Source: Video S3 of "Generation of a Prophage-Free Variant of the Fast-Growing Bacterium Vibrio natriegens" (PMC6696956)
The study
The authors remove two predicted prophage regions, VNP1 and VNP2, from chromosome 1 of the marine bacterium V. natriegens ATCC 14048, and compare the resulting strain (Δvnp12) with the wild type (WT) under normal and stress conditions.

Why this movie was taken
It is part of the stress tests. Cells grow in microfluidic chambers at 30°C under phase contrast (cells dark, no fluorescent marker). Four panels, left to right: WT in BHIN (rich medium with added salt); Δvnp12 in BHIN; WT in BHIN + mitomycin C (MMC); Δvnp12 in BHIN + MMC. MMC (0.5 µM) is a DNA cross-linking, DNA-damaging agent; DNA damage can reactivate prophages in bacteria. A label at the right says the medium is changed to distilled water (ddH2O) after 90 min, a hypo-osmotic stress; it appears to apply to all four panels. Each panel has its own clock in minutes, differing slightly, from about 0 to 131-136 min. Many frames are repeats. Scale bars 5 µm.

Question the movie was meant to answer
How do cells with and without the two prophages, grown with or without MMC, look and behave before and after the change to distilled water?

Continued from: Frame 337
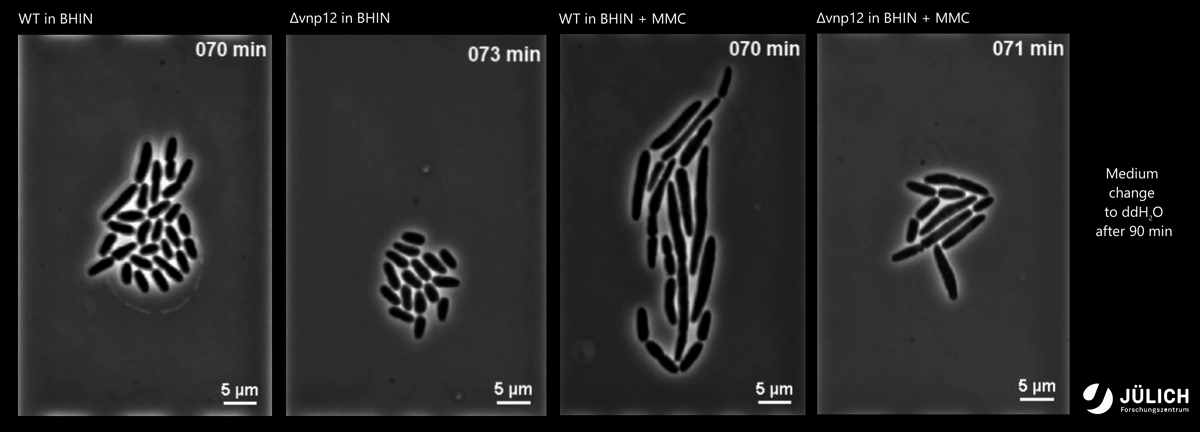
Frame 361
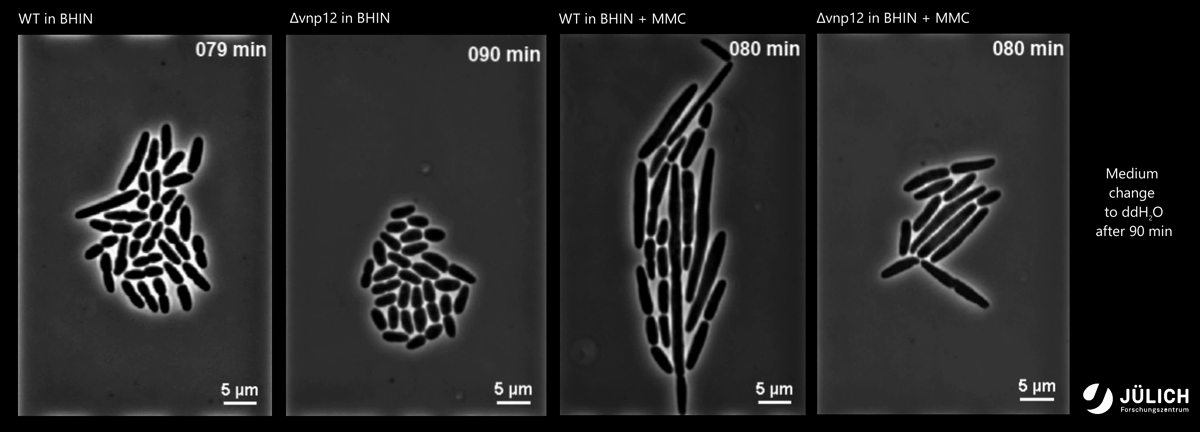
Δvnp12 under MMC goes on recovering septation, so the division block is reversible without VNP1 and VNP2, perhaps as repair eases the SOS response. The long upper rod resolves into two by 74 min, and the notched lower-left rod releases its short end cell, confirming an off-centre septum. The lone lower cell lengthens and gains a waist by 80 min, while long central rods remain undivided.

MMC-treated wild type is equally mixed. Its left column breaks into short cells as the central filaments keep elongating. By 74 min the longest filament has pushed its tip through the V, whose cells close up on either side of it; the tip then reaches the chamber's lower edge and narrows a short way behind its end, perhaps an off-centre constriction of its own.

Without MMC, the wild type forms many new waists by 79 min, although two long left-edge rods still lack a clear septum. Δvnp12 roughly doubles to about 35 cells, but over 17 min on its clock, so the panels are not time-matched. No lysis appears, and even Δvnp12 at 90 min shows no osmotic response yet.

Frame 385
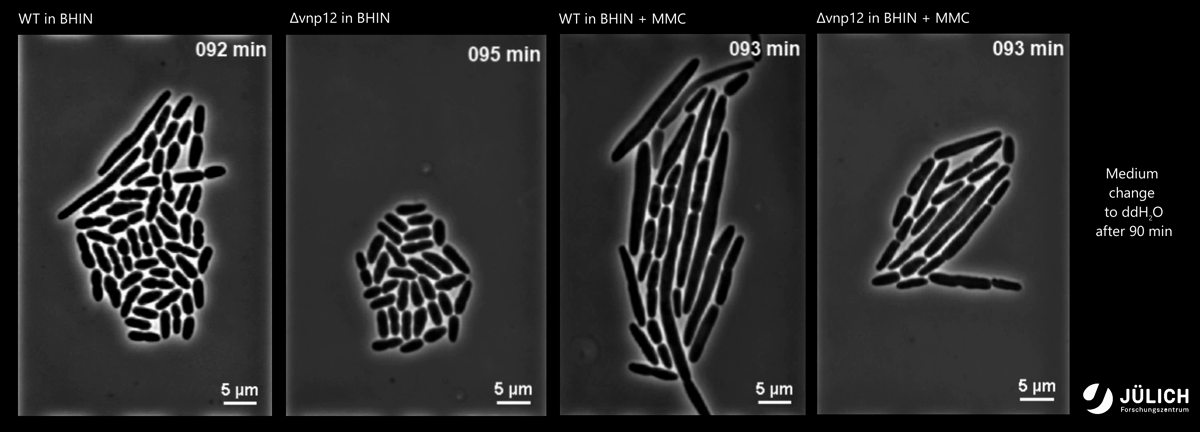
Growth and division carry all four populations past the nominal switch to water with no clear osmotic response: nearly all cells stay dense and rod-shaped, so the water probably has not yet replaced the medium around them. The untreated wild type gains about half as much cell area again during the 11 min unrecorded gap to 90 min, in line with its earlier doubling time, then rearranges by 92 min. Two edge rods become filaments without MMC, so some spontaneous division failure occurs in this strain. Untreated Δvnp12 enlarges its total cell area by roughly 15% over 5 min, close to its usual pace, and its cells reorient.

Under MMC, the wild-type filaments lengthen and bend, probably buckling as their ends meet resistance, while lower-left relatives divide and hinge crosswise. One body near the upper filament looks paler than its neighbours by 91–93 min. It may have lost cytoplasm, possibly the first lysis, but one cell cannot implicate a prophage. Δvnp12 again shows reversible division delay: its left column breaks into shorter cells, the lower waisted rod resolves into a chain, and an upper-tip cell swings crosswise by 93 min.

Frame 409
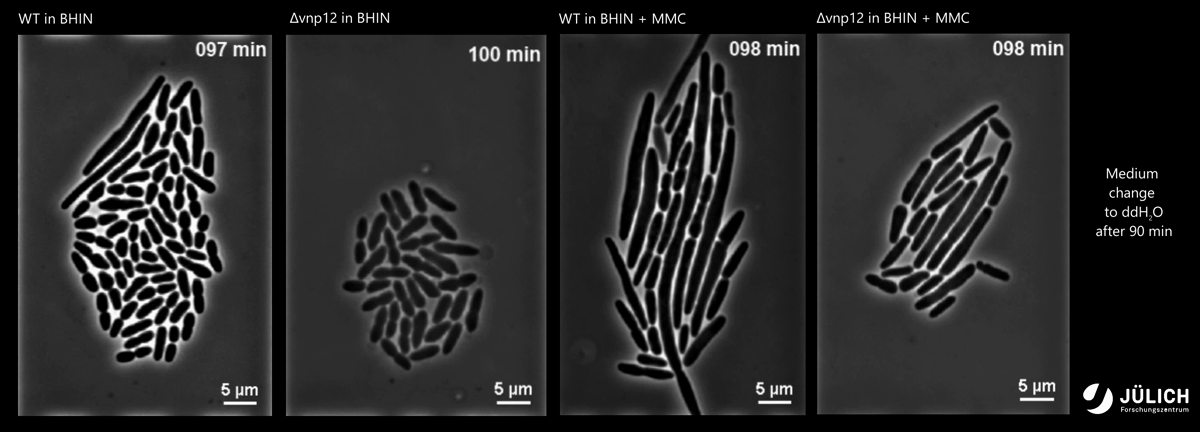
Untreated Δvnp12 is the first population to show a probable osmotic response, and it comes abruptly. Its cells are dense and well packed at 98 min, after steady growth, but by 100 min nearly all are paler and more loosely spaced, and one edge cell has a faint round body at its outer pole. Water has probably entered faster than the cells could release solutes, diluting the cytoplasm, though leakage would look similar and a focus shift could add to the paling. The round body is probably membrane and cytoplasm pushed through a weak spot in the wall. Most cells keep their rod outlines, so their walls still hold.

The other groups stay dense on clocks 2–3 min behind, so this is not yet a strain difference. Untreated wild type continues dividing. Under MMC, the wild type's upper rods swing into line and a filament reaches the chamber's top, while its pale body persists; Δvnp12's lower chain folds into parallel cells.

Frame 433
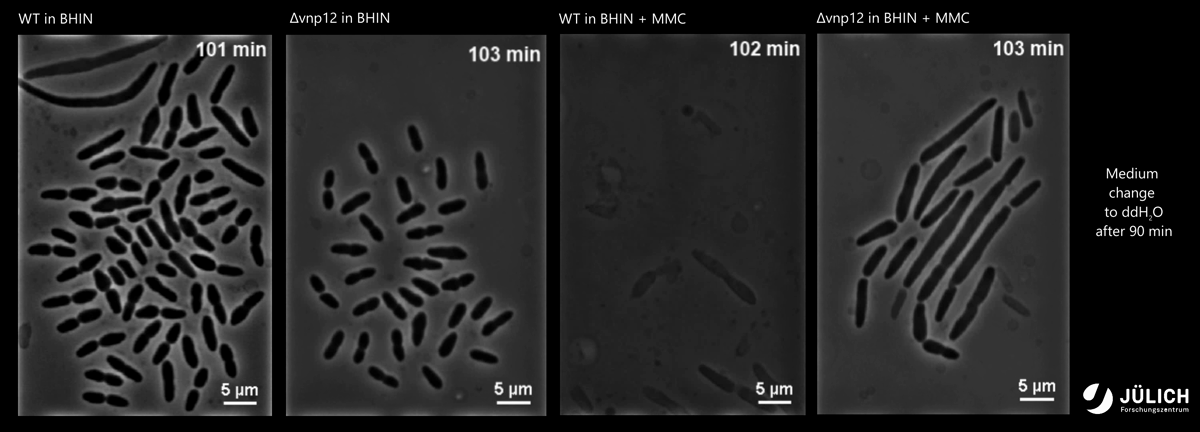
Water shock now hits all four populations, and MMC-treated wild type fails catastrophically: its packed cells, short and long, are nearly all gone between 98 and 100 min, leaving pale ghosts, one round body and a few dense rods, which have also greyed by 102 min. Inrushing water probably burst the envelopes, although some cells may have been washed out. In this study's recording of the same MMC treatment without water, wild-type cells are still dense beyond 100 min, so water is the likely trigger. Prophage lysis proteins could have weakened the envelopes, but nothing here reports them, and in the companion reporter movie capsid signal appears only from about 120 min, in few cells.

MMC-treated Δvnp12 mostly persists. Its long rods pale at 101 min but are denser by 103 min, while about five short cells at the edge stay pale, so neither division block nor length alone explains the wild-type collapse.

Untreated cells of both strains swell but mostly keep their rod shape, and they move apart too fast for growth, perhaps as lost salt weakens adhesion. One wild-type filament pales and widens. Untreated Δvnp12 then darkens and shortens by about 14% between 102 and 103 min, as expected if solutes and water leave again.

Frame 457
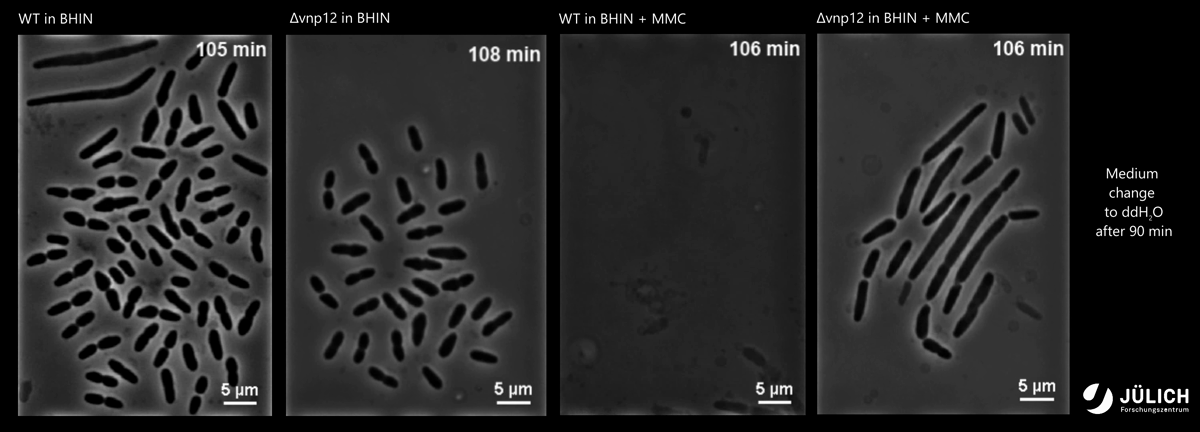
The surviving populations pass from swelling to volume recovery, with or without MMC. Untreated wild-type rods become about 11% shorter between 103 and 105 min while their centres stay in place, so the gaps between them widen. MMC-treated Δvnp12 shortens by about 14% between 103 and 104 min and darkens, much as untreated Δvnp12 had done a little earlier. This probably reflects solute loss with water following; in E. coli, mechanosensitive channels open under raised membrane tension and protect cells in such a shock [PMC6222198]. The recovery therefore needs neither prophage loss nor normal division. The pale wild-type filament darkens again and its neighbour straightens, so that paling was reversible rather than a failing envelope. Untreated Δvnp12 now stays dense and almost motionless, with no visible growth, as expected without salt or nutrients.

MMC-treated wild type shows no recovery: its remaining ghosts move or break into debris by 106 min, as expected for burst envelopes being flushed out. MMC-treated Δvnp12 keeps most of its long rods dense; one end cell swings outward by 104 min, and the outlying pale cell stays pale, probably already permeabilised.

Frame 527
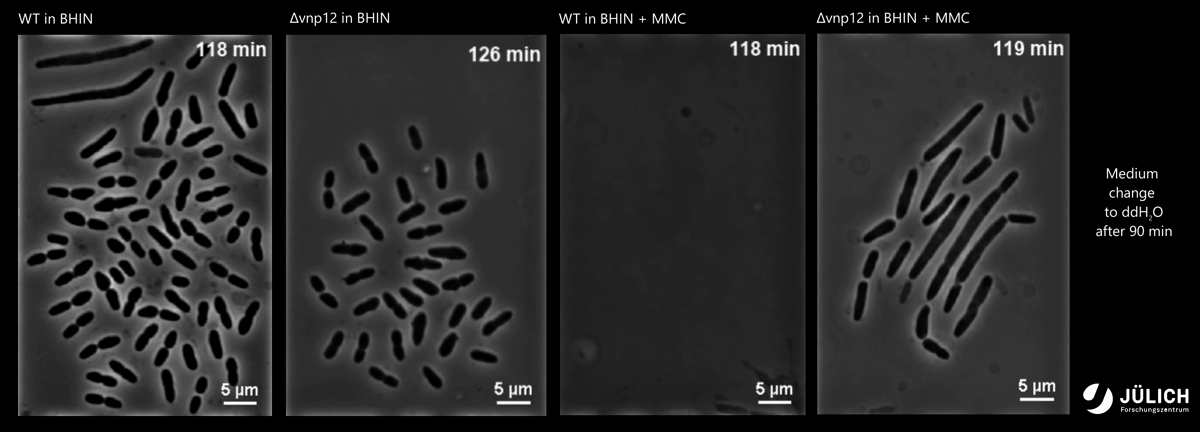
The remaining cells have settled into arrest: without salt or nutrients, growth and division stop while most envelopes stay sealed. Untreated cells of both strains hold their positions over 13–18 min, about a full generation earlier, and waisted cells stay pinched without splitting. Wild-type rods only creep about 4% shorter between 105 and 118 min, so most of the volume loss came in the first minutes. A dense cytoplasm shows retained contents, not viability.

Failure is rare and individual so far. One untreated wild-type rod pales abruptly between 105 and 108 min, then stays pale with its outline unchanged. Its membrane probably became leaky, releasing cytoplasm while the wall held its shape; a focus change would have affected its neighbours too. In untreated Δvnp12, a few cells grow small dark knobs on a side or pole by 118–126 min without paling, probably bits of membrane and cytoplasm pushed through local weak spots.

In MMC-treated wild type, the central ghosts vanish between 108 and 111 min, probably flushed away, leaving one small round body and scraps near the lower edge. MMC-treated Δvnp12 keeps its long rods dense, though its outlying pale cell shifts at 114 min and is gone by 116 min. The contrast between the treated strains persists.

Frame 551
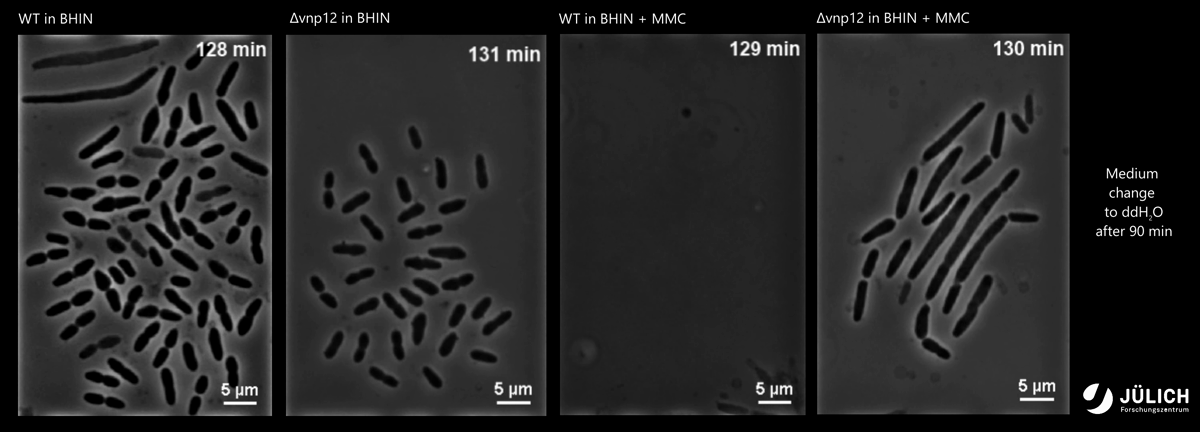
Untreated wild-type cells swell a second time, and some then lose their contents. Across the unrecorded gap from 118 to 126 min, matched rods become about 17% longer and slightly wider, and the lower filament extends until its end reaches the chamber wall. MMC-treated Δvnp12 lengthens by about 9% over its own gap. No cell divides and the rods are already shortening again at 128 min, so this is probably renewed water entry rather than growth, perhaps after a change in the fluid outside; a focus shift alone would not lengthen the filament so much.

Envelope failure follows. One waisted cell greys slightly by 126 min and clearly by 128 min, when two neighbouring bodies near the colony centre and a pinched pair at the lower left pale together within one imaging step. Renewed stretching may have opened weakened membranes. Sisters failing together suggests a cytoplasm still shared through an unfinished septum, or a similar inherited weakness. Their outlines persist, so membranes probably leak while the wall holds. The upper filament also greys.

Untreated Δvnp12 keeps its length and contents to 131 min apart from its small knobs, but its smaller colony offers fewer chances to catch failures, so a prophage effect is unproven. Treated Δvnp12 keeps its long rods dense, with only an upper-tip cell paler. Treated wild type remains debris.

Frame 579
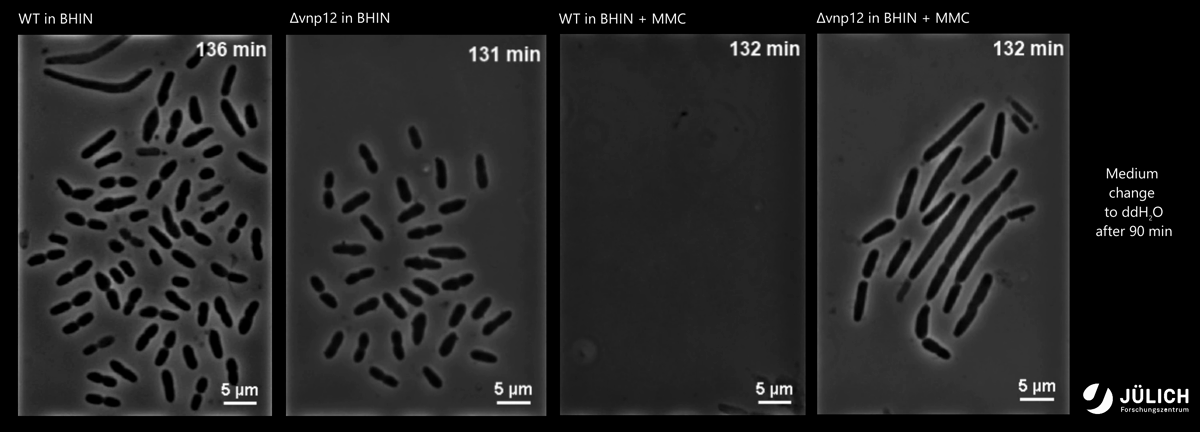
The untreated wild type loses the volume it had regained: its rods shrink slightly by 131 min and then shorten abruptly, by about 10%, before 133 min, ending close to their length of 118 min. Both filaments draw in and bend, and an end-to-end pair at the left edge folds. Turgor probably falls as solutes escape and the stretched wall recoils, or because the fluid outside changes again; cell edges also blur a little, so focus may add to it, but not enough to retract a filament. Already pale rods shrink too, and one has a small dark body at its pole from 131 min, perhaps extruded cytoplasm. By 136 min a few more cells grey, so leakage continues.

MMC-treated Δvnp12 keeps its long rods dense, but by 132 min its outward-pointing end cell shrinks and two pale upper-tip cells realign. Treated wild type loses most of its last scraps, probably to flow. Untreated Δvnp12 adds nothing, its clock staying at 131 min. The ending fits prophage-dependent fragility under MMC, but one colony per condition cannot prove it.

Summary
*V. natriegens* couples rapid growth to regular division, and its wall and membrane must hold back turgor when outside salt falls. Total cell area doubled about every 21–24 min in all four chambers over the first hour, so neither MMC nor the prophages slowed growth. Under MMC, first divisions finished by about 18 min; from roughly 33–48 min some cells of both strains kept elongating without septa while relatives still divided, probably through SOS inhibition of division. Delayed rods divided again from about 60 min. Water effects appeared at about 98–103 min, later than the nominal 90 min switch. Treated wild type collapsed between 98 and 100 min, leaving mostly ghosts that later vanished. The other three populations swelled, moved apart and then shortened by about 11–14% within minutes, keeping most of their contents but no longer growing. Untreated wild type lengthened again, by about 17%, across the gap to 126 min, shrank back by 133 min, and some of its cells leaked.

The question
The movie answers this partly. Before water, both untreated strains grow mainly as short rods, and MMC produces elongated cells in both (57–60 and 97–100 min), so the prophages are not needed for the division delay. After water, most untreated cells keep their contents; treated wild type is destroyed, while treated Δvnp12 mostly persists (98–103 and final frames). The study's recording of MMC without water still shows dense wild-type cells beyond 100 min, so water is the likely trigger. This fits prophage-dependent fragility. The mechanism is open: MMC can induce these prophages, and wild-type cultures given a higher dose showed lysis after 3–4 h [PMC10476420], but in the companion reporter movie capsid signal appears only from about 120 min (VNP1) and 200 min (VNP2), in few cells. Lysis or other prophage proteins could act before capsid fluorescence is visible. The movie shows neither phage production nor viability, some wild-type cells may have been washed out, and each condition is one colony.

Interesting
First, length alone does not predict bursting. Two long filaments in untreated wild type persisted to 136 min, treated Δvnp12 kept its longest rods while short edge cells paled, and short treated wild-type cells vanished too. Confidence is moderate. Filaments made with cephalexin in both strains could be water-shocked.

Second, division returned unevenly under MMC, even in Δvnp12, where a long rod cut off a short cell from one end by about 63 min, while growth continued. Relatives may differ in damage or repair. I am confident of the pattern, less of the cause; an SOS reporter with labelled FtsZ, in normal and *recA* mutant cells, would test it.

Third, untreated wild-type cells paled in small groups, including a pinched pair, at 126–128 min, just after the second swelling. Renewed stretching, shared cytoplasm or spontaneous prophage induction could explain this. Confidence is low, because the swelling fell in an unrecorded gap, its cause is unknown, and Δvnp12 had fewer cells and a shorter record. Controlled medium switches with propidium iodide, a prophage reporter and regrowth after salt return could separate swelling, leakage, induction and death.

